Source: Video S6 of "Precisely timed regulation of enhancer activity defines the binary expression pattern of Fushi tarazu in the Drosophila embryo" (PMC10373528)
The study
The authors use live confocal imaging of Drosophila melanogaster embryos to ask how the enhancers of fushi tarazu (ftz), a gene encoding a transcription factor that helps set up the body segments, are coordinated in time.

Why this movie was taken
To follow transcription from the endogenous ftz gene, which carries 24 MS2 stem loops in its 3' UTR. Maternally supplied MCP-mCherry-NLS binds the loops and also marks nuclei. Only the mCherry signal is displayed: nuclei are blue, and sites of transcription are accentuated in yellow (filtered, maximum-intensity projection). The embryos also carry LlamaTagged Ftz and eGFP, but that protein signal is not displayed. Single zoomed-in panel; the dorsal-ventral direction should run vertically. The printed clock is in minutes relative to the onset of gastrulation (negative is before), from -35 to 10 min. Scale bar 20 µm. File order and caption point to Video S6, but a similar zoomed-in view of an enhancer reporter exists, so the exact construct is not fully certain.

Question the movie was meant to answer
Where and when is ftz transcribed in the nuclei, and how do the number, brightness and persistence of the transcription spots behave over time?

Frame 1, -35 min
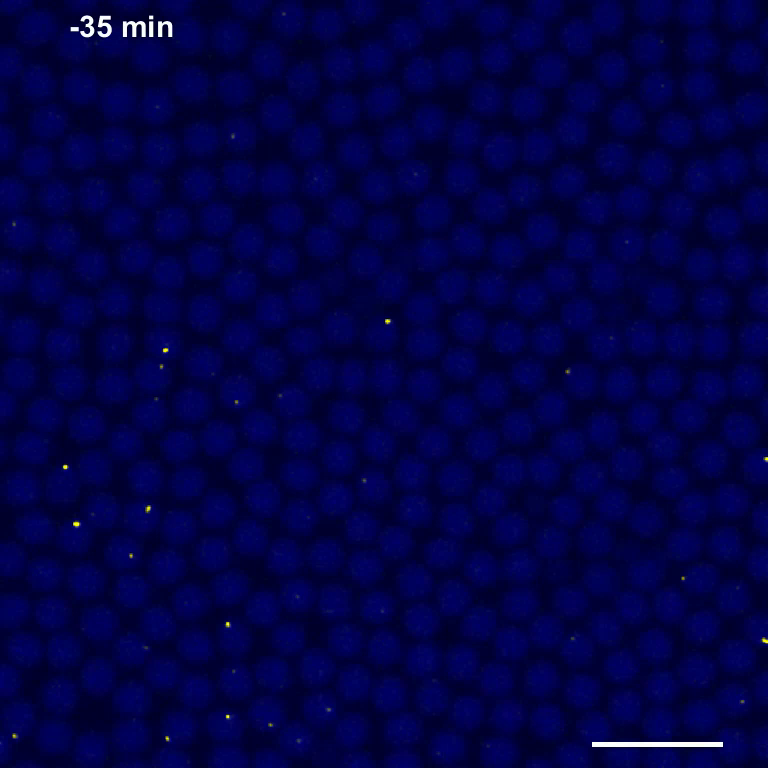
The embryo is probably midway through nuclear cycle 14, with a single layer of nuclei at its surface being enclosed by membrane as cellularization proceeds; membranes are not labelled here. The nuclei are round, evenly packed interphase nuclei, about 5 µm across, and none is dividing. Each carries ftz, a pair-rule gene that other work shows is expressed in seven stripes across the head-to-tail axis. In that work, gap and other pair-rule proteins act through early elements such as the zebra enhancer, while Ftz protein itself sustains expression through an autoregulatory enhancer. The experiment asks how control passes between such inputs over time.

When polymerases transcribe the tagged gene, MCP-mCherry gathers on the MS2 loops of nascent RNA, so a spot marks an active locus and its brightness roughly reports how many loop-bearing transcripts are there. Because the loops lie in the 3' UTR, a spot appears only after polymerase has crossed most of the gene.

At present ftz is silent or below detection in most nuclei. About a dozen loci are bright, mainly in a loose group on one side of the field plus a couple at the opposite edge. These may foreshadow stripes, but neighbouring nuclei are not yet firing together. The faintest specks could be weak transcription or background.

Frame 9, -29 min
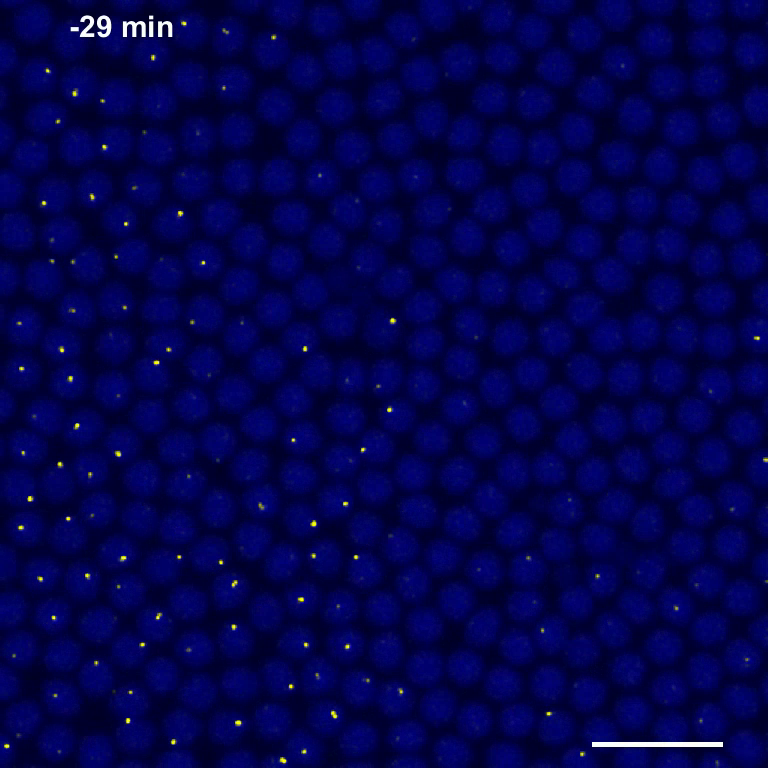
Nuclei are now recruiting ftz into active transcription region by region: about 80 loci are clearly firing, up from fewer than 20. Activity first filled in around the early loose group, then spread along the dorsal-ventral direction until that side of the field formed a broad, patchy domain several nuclei wide. A second, shorter group came on later beside it, with few active nuclei between them. These are probably stripes emerging, though their edges are ragged and many nuclei inside are silent.

This patchiness fits early enhancers crossing their activation thresholds at different moments in neighbouring nuclei, with local repressors perhaps holding the rest off; neither input is visible here.

Most nuclei on the opposite side remain quiet. A few there lit up at -30 min and were dark about a minute later. Because ftz is short and its loops lie near the 3' end, bound RNA is soon released once initiation pauses, so these look like isolated bursts rather than sustained activation.

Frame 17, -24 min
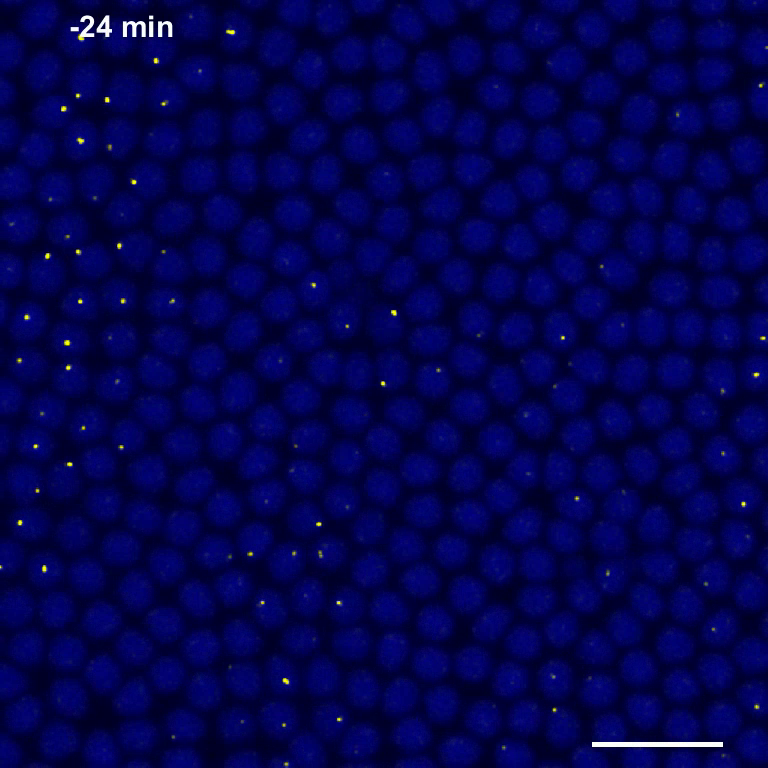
The embryo is now shutting ftz off in many of the nuclei it had just recruited. Firing peaked near -27 min at about 85 loci, then fell, leaving about 60. The loss is regional: the broad domain has withdrawn from its side facing the second group, leaving a strip of active nuclei along its outer side, and one dorsal-ventral end has gone almost silent. The second group has thinned to scattered nuclei. Silenced nuclei remain in view with similar MCP-mCherry signal, so drift out of focus is an unlikely explanation.

Many surviving loci are still bright, so the drop looks more like nuclei stopping initiation than every locus weakening equally. Early enhancer drive is probably fading, or repressors are trimming the domain, before autoregulation can sustain ftz; these enhancers cannot be told apart here. Lost spots do not mean lost mRNA or Ftz protein.

A few loci now fire along the opposite edge, perhaps another stripe starting, while isolated loci nearby still flicker on and off within minutes.

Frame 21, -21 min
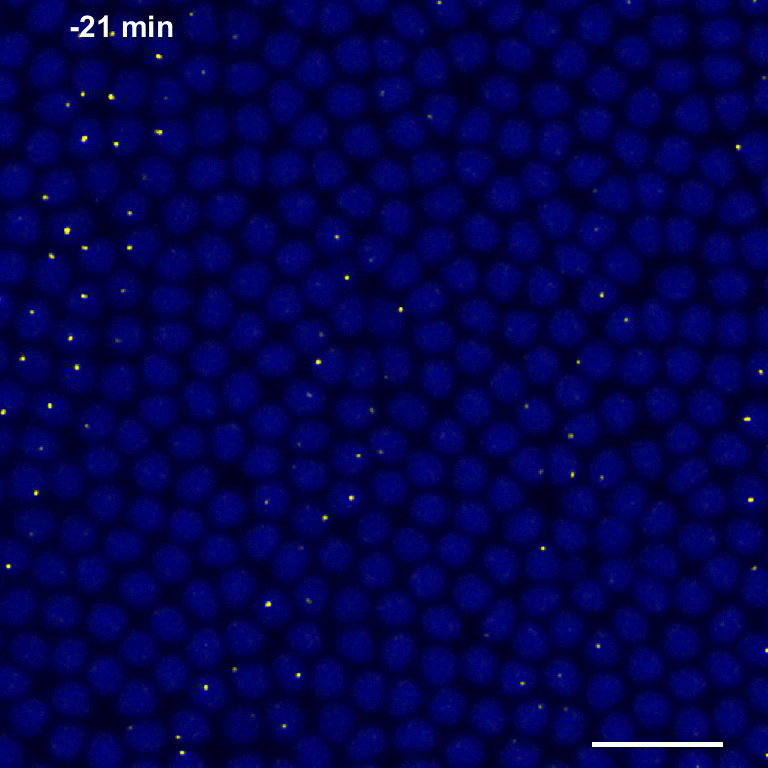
The embryo has stopped losing active ftz loci overall: about 60 still fire clearly, so the steep shutdown after -27 min has levelled off, and what changes now is which nuclei fire. In the surviving strip of the broad domain, many of the same nuclei are still active after three minutes, some dimming and re-brightening in between. That needs repeated initiation, since short ftz transcripts should leave quickly. The strip's already quiet end keeps thinning.

Elsewhere the roster turns over. In the second group some loci persist while others switch off or start, and its active nuclei now form a sparse, slanting dorsal-ventral line. A looser third band has appeared toward the opposite edge, where a few loci stay on. One of its nuclei strengthens over about two minutes, unlike the earlier brief flickers.

This looks like weak stripes being sketched out. Early elements are probably firing intermittently; early autoregulation might contribute, but this signal cannot separate them.

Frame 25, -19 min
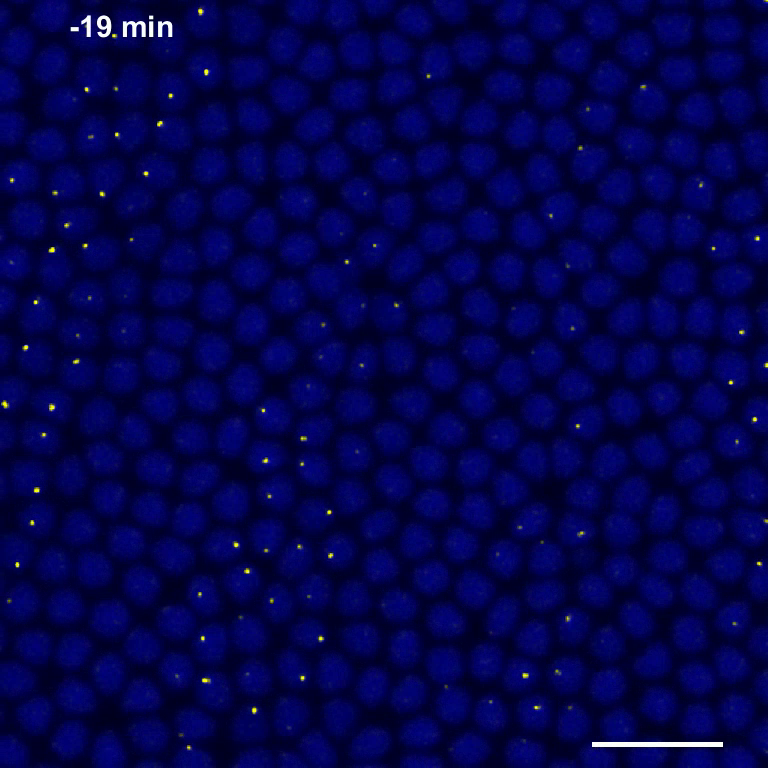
The embryo is re-recruiting ftz loci, now more clearly in stripes. About 70 fire, up from about 60, with the largest gain in the second group: around 20 are active along one dorsal-ventral half, mostly lit from -20 min onward. The outer strip of the broad domain persists, and the looser third band keeps turning over. At the opposite edge, active nuclei are probably gathering into a fourth band. The bands lie roughly 30 to 40 µm apart, about right for pair-rule stripes, while most nuclei between them stay dark.

Drive within a stripe is still discontinuous. At the sparser end of the second group, neighbouring loci fade or vanish, then some relight in the same nuclei within a couple of minutes. This suggests those nuclei remain competent and pause between bursts. An isolated nucleus beyond them fired once and faded.

The embryo is probably strengthening activation while repressors keep interstripes silent; zebra-element input and autoregulation remain inseparable here.

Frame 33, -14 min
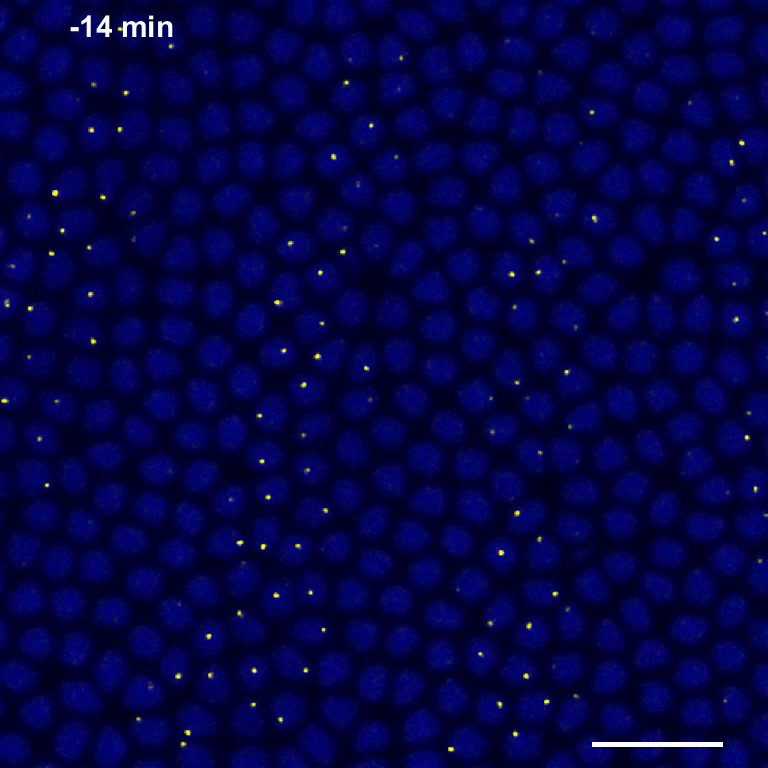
The embryo is now consolidating ftz into four stripes, with about 95 loci clearly firing. The second stripe has filled its formerly sparse half and runs along dorsal-ventral as a band mostly two to three nuclei wide. The third has gained most, from scattered loci to more than 20, largely after -16 min. The first is not gaining: it has kept losing loci along its flank facing the second, and because the stripes slant, one end of it now reaches the limit of the view.

Many recruits in the second and third stripes lie on the side facing the first stripe, while several earlier loci on the far side have dimmed or stopped. With the first stripe losing loci on its matching flank, all three are changing in the same direction. Nuclei hardly move, so this is expression being reassigned between cells, probably as pair-rule repressor boundaries shift.

Individual loci still dim within a minute, so firing remains bursty, but it lasts longer than before. Stronger, more coherent recruitment would fit autoregulation joining the early elements, but rising early drive would look the same.

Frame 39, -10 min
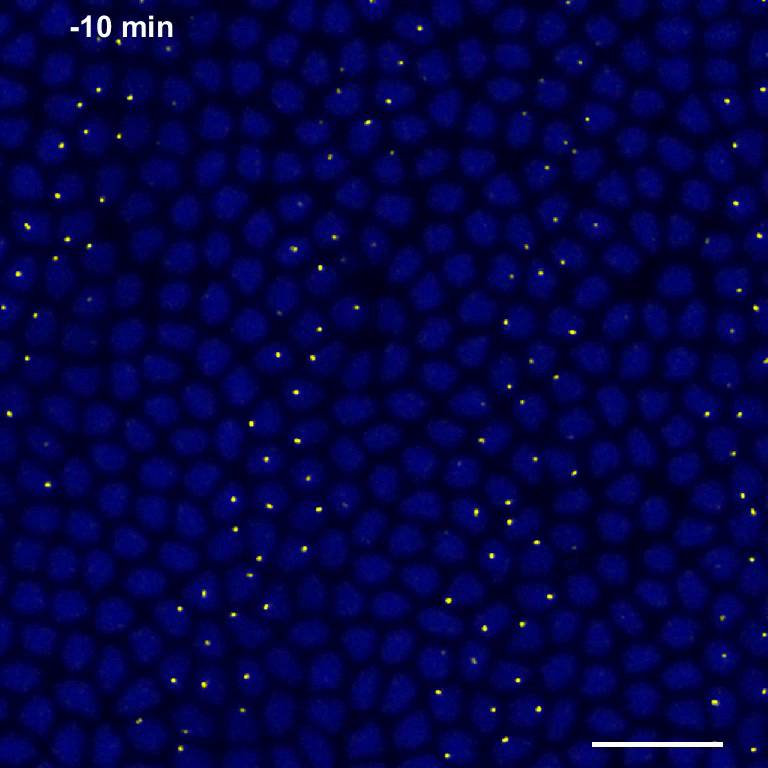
The embryo is turning its patchy ftz bands into continuous stripes. Roughly 120 loci now fire, up from about 95, with most of the gain in the third and fourth stripes: the third has filled its previously sparse half along dorsal-ventral, and the fourth has become an almost unbroken edge. The first holds steady, and most nuclei between stripes stay silent.

Activity is still moving between cells. In the second stripe's denser half, several nuclei on the side away from the first stripe went dark as others on the facing side switched on, and the third and fourth stripes also gained nuclei on that flank. One third-stripe recruit appeared at about -11 min and stayed lit. This continued bias suggests a directed boundary shift, probably set by pair-rule repressors; other work describes pair-rule stripes shifting anteriorly through nuclear cycle 14 [PMC5633203], but this view does not establish which end is anterior.

Many stripe loci now stay lit throughout, with only modest dimming, so polymerase must be reinitiating often. Such persistence would suit growing autoregulation, though sustained early input remains possible.

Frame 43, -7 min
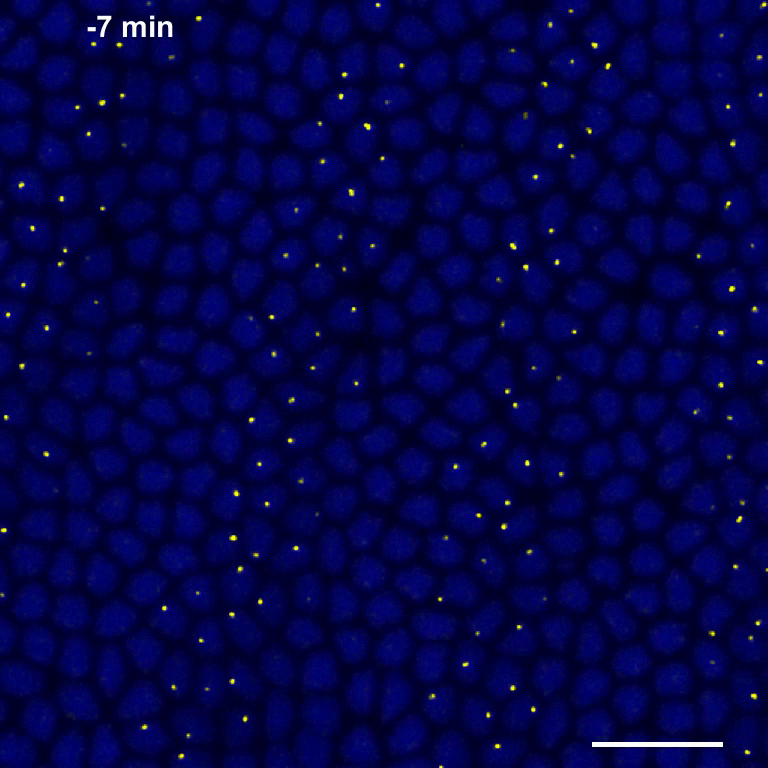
The embryo is still reinforcing its ftz stripes, but gains are slowing: about 135 loci now fire, against roughly 120 at -10 min. Most of the strengthening is at the formerly weaker dorsal-ventral end of the second and third stripes, where dim loci have brightened and more nuclei have joined, while interstripes stay mostly silent.

Stripe edges are still shifting between cells. On the third stripe's side facing the first, one faint locus brightened at -9 min and stayed lit; across the stripe, a steadily bright one faded to almost nothing within about two minutes. Such rapid loss suggests initiation stopped, probably by repression, letting nascent transcripts run off. Core nuclei mostly stay on: most loci firing at -8 min remain detectable in every frame since, consistent with autoregulation but not proof of it.

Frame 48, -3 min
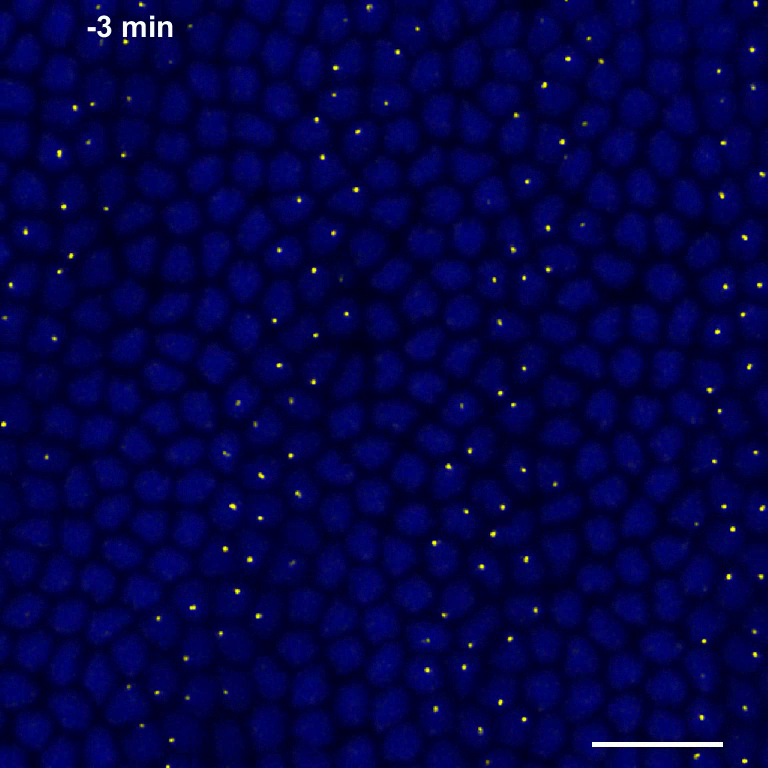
The embryo has reached a plateau of ftz activity: about 130 loci fire, much as at -7 min, and the four stripes are now being refined by swapping nuclei rather than by growing. Most interstripe nuclei stay silent.

In the second stripe, at least three nuclei on the side away from the first stripe shut ftz off by about -5 min, while others on the facing flank came on and were still firing, some weakly. This prolongs the same directed exchange, probably through moving repressor boundaries.

The third stripe is less orderly. Two facing-flank nuclei were recruited at its weaker end, but their loci flickered. Along its far flank, several loci dimmed together around -5 min, then recovered at least partly. A dimming edge locus is therefore not necessarily a repressed one, so edges cannot be judged from single frames.

Core loci mostly persist, implying frequent reinitiation. That would suit established autoregulation, though it does not exclude early enhancers. Nuclei have moved only slightly, with no clear gastrulation movement yet.

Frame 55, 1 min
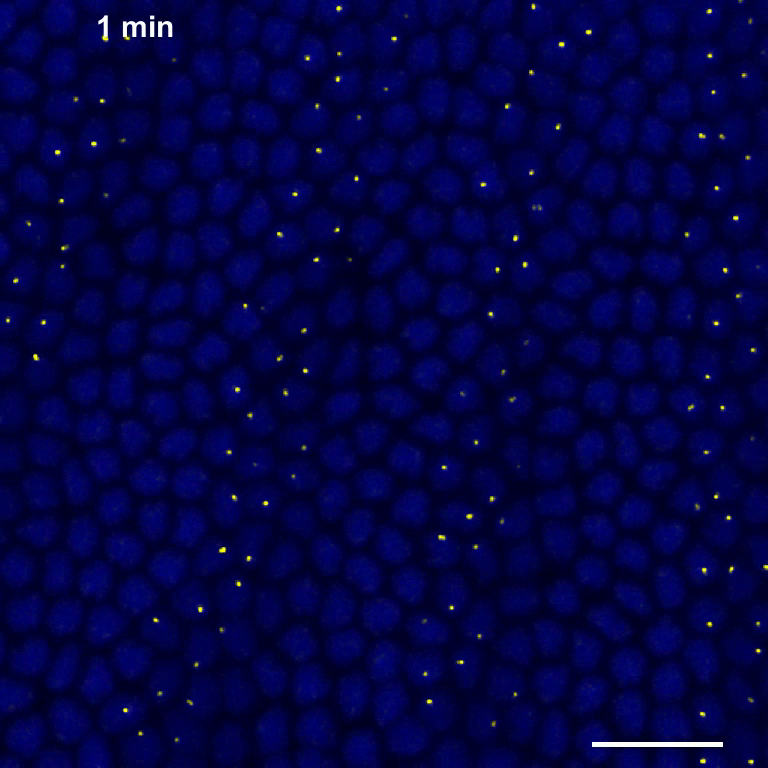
The embryo has passed its plateau and is narrowing the third ftz stripe just as the clock marks gastrulation onset. Clear loci fall to about 110, with much of the loss from the third stripe's flank away from the first.

That flank shuts off nucleus by nucleus. The outermost loci fade over about one to two minutes and are gone by 0 min; a neighbour nearer the core stays bright until about -1 min, then nearly vanishes. Unlike the earlier dimming that recovered, several of these nuclei have stayed dark for a minute or more although they remain in view. This order fits a repressor boundary moving inward and stopping initiation, though waning activator could do the same.

The first stripe also loses about a quarter of its loci, mostly on its flank facing the second, which is the same side of the stripe. The second mostly persists, and one nucleus on its facing flank has come on since about -1 min and stayed lit, continuing the directed exchange. The fourth holds, so this is a one-sided trimming rather than a global shutdown. Surviving core loci fit autoregulation locking in the narrower pattern. Nuclei have drifted only a micron or two, with no fold visible.

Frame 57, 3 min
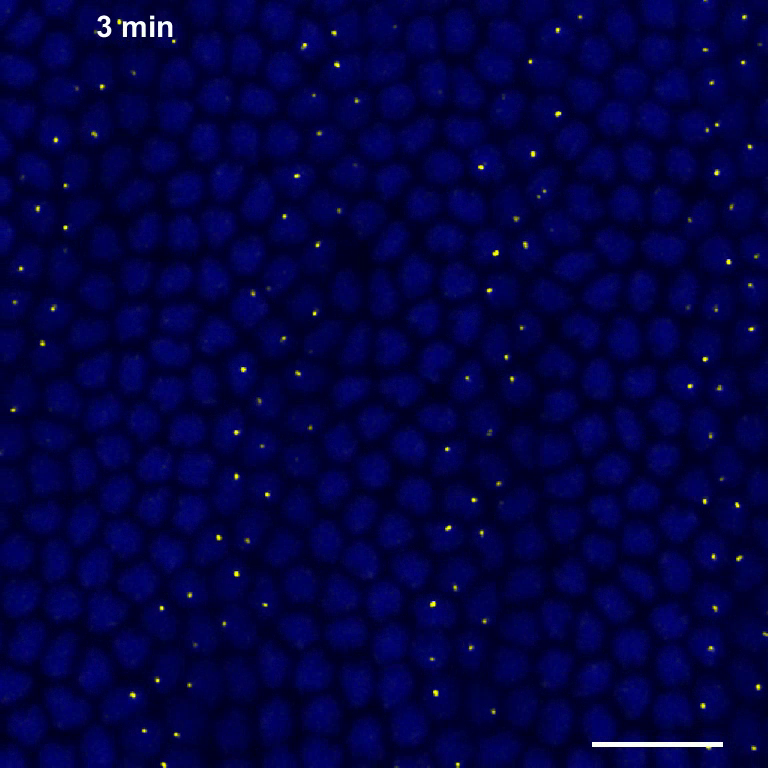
The embryo is keeping its ftz stripes while trimming the second one. About 100 to 110 loci fire clearly, little changed from 1 min. The second stripe's flank away from the first is now weakening: several bright loci there fade to faint or undetectable within about two minutes, while the core mostly persists. This resembles the third stripe's earlier narrowing, again fitting advancing repression, though recovery remains possible.

The third stripe has stopped shrinking. Dim loci along its middle re-brighten, and one weak facing-flank locus becomes strongly active, so some nuclei that looked close to shutting off were only between bursts. One nucleus goes from a faint pair of spots to a bright spot and back to a pair about 1 µm apart. Almost every active nucleus shows a single site, so this embryo probably carries one tagged allele and the pair is its two replicated sister copies firing side by side.

Nuclei shift together 2 to 3 µm, mainly along dorsal-ventral and faster than before. Gastrulation may be pulling on this tissue, although whole-embryo drift would look similar; no fold is visible.

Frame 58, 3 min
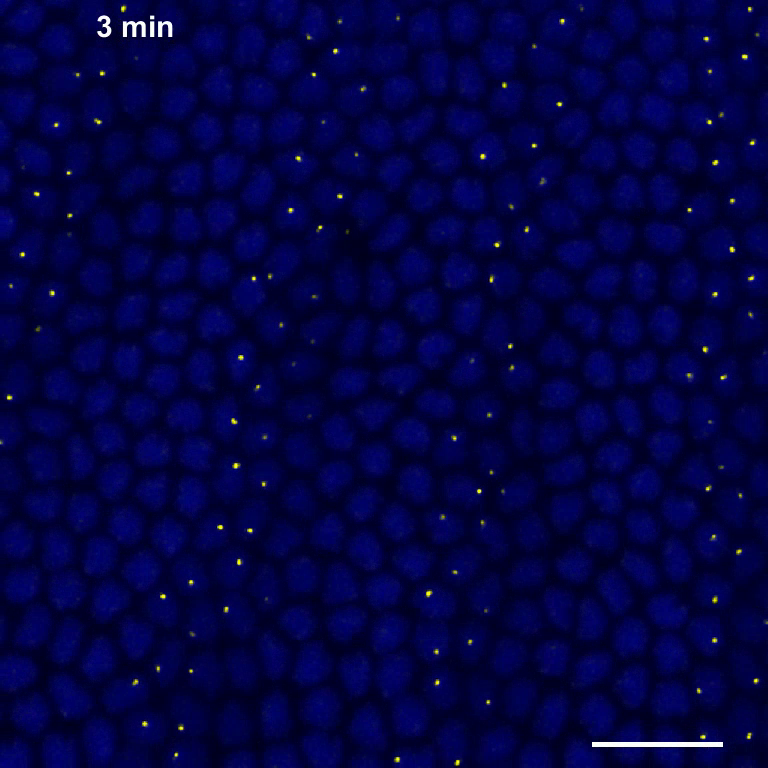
The embryo keeps trimming the second ftz stripe while the other stripes stay in place; overall activity is level or slightly lower, near 100 clear loci. Within a minute or less, three or so more loci on the second stripe's flank away from the first drop from clear to faint, side by side along dorsal-ventral. The core beside them stays bright, and two weak loci near the facing flank strengthen. This favours a one-sided loss of initiation, probably by advancing repression. Those flank nuclei are dim in MCP-mCherry, so sinking out of focus could contribute.

Recovery still occurs: toward one end of the same stripe, a faint locus has brightened. In the third stripe, two loci on the facing flank weaken, so gains on that side are not all permanent.

Nuclei move together another 1.5 to 2.5 µm along dorsal-ventral, keeping their neighbours. The continuing, quickening shift makes gastrulation pull more likely, though whole-embryo drift is not excluded.

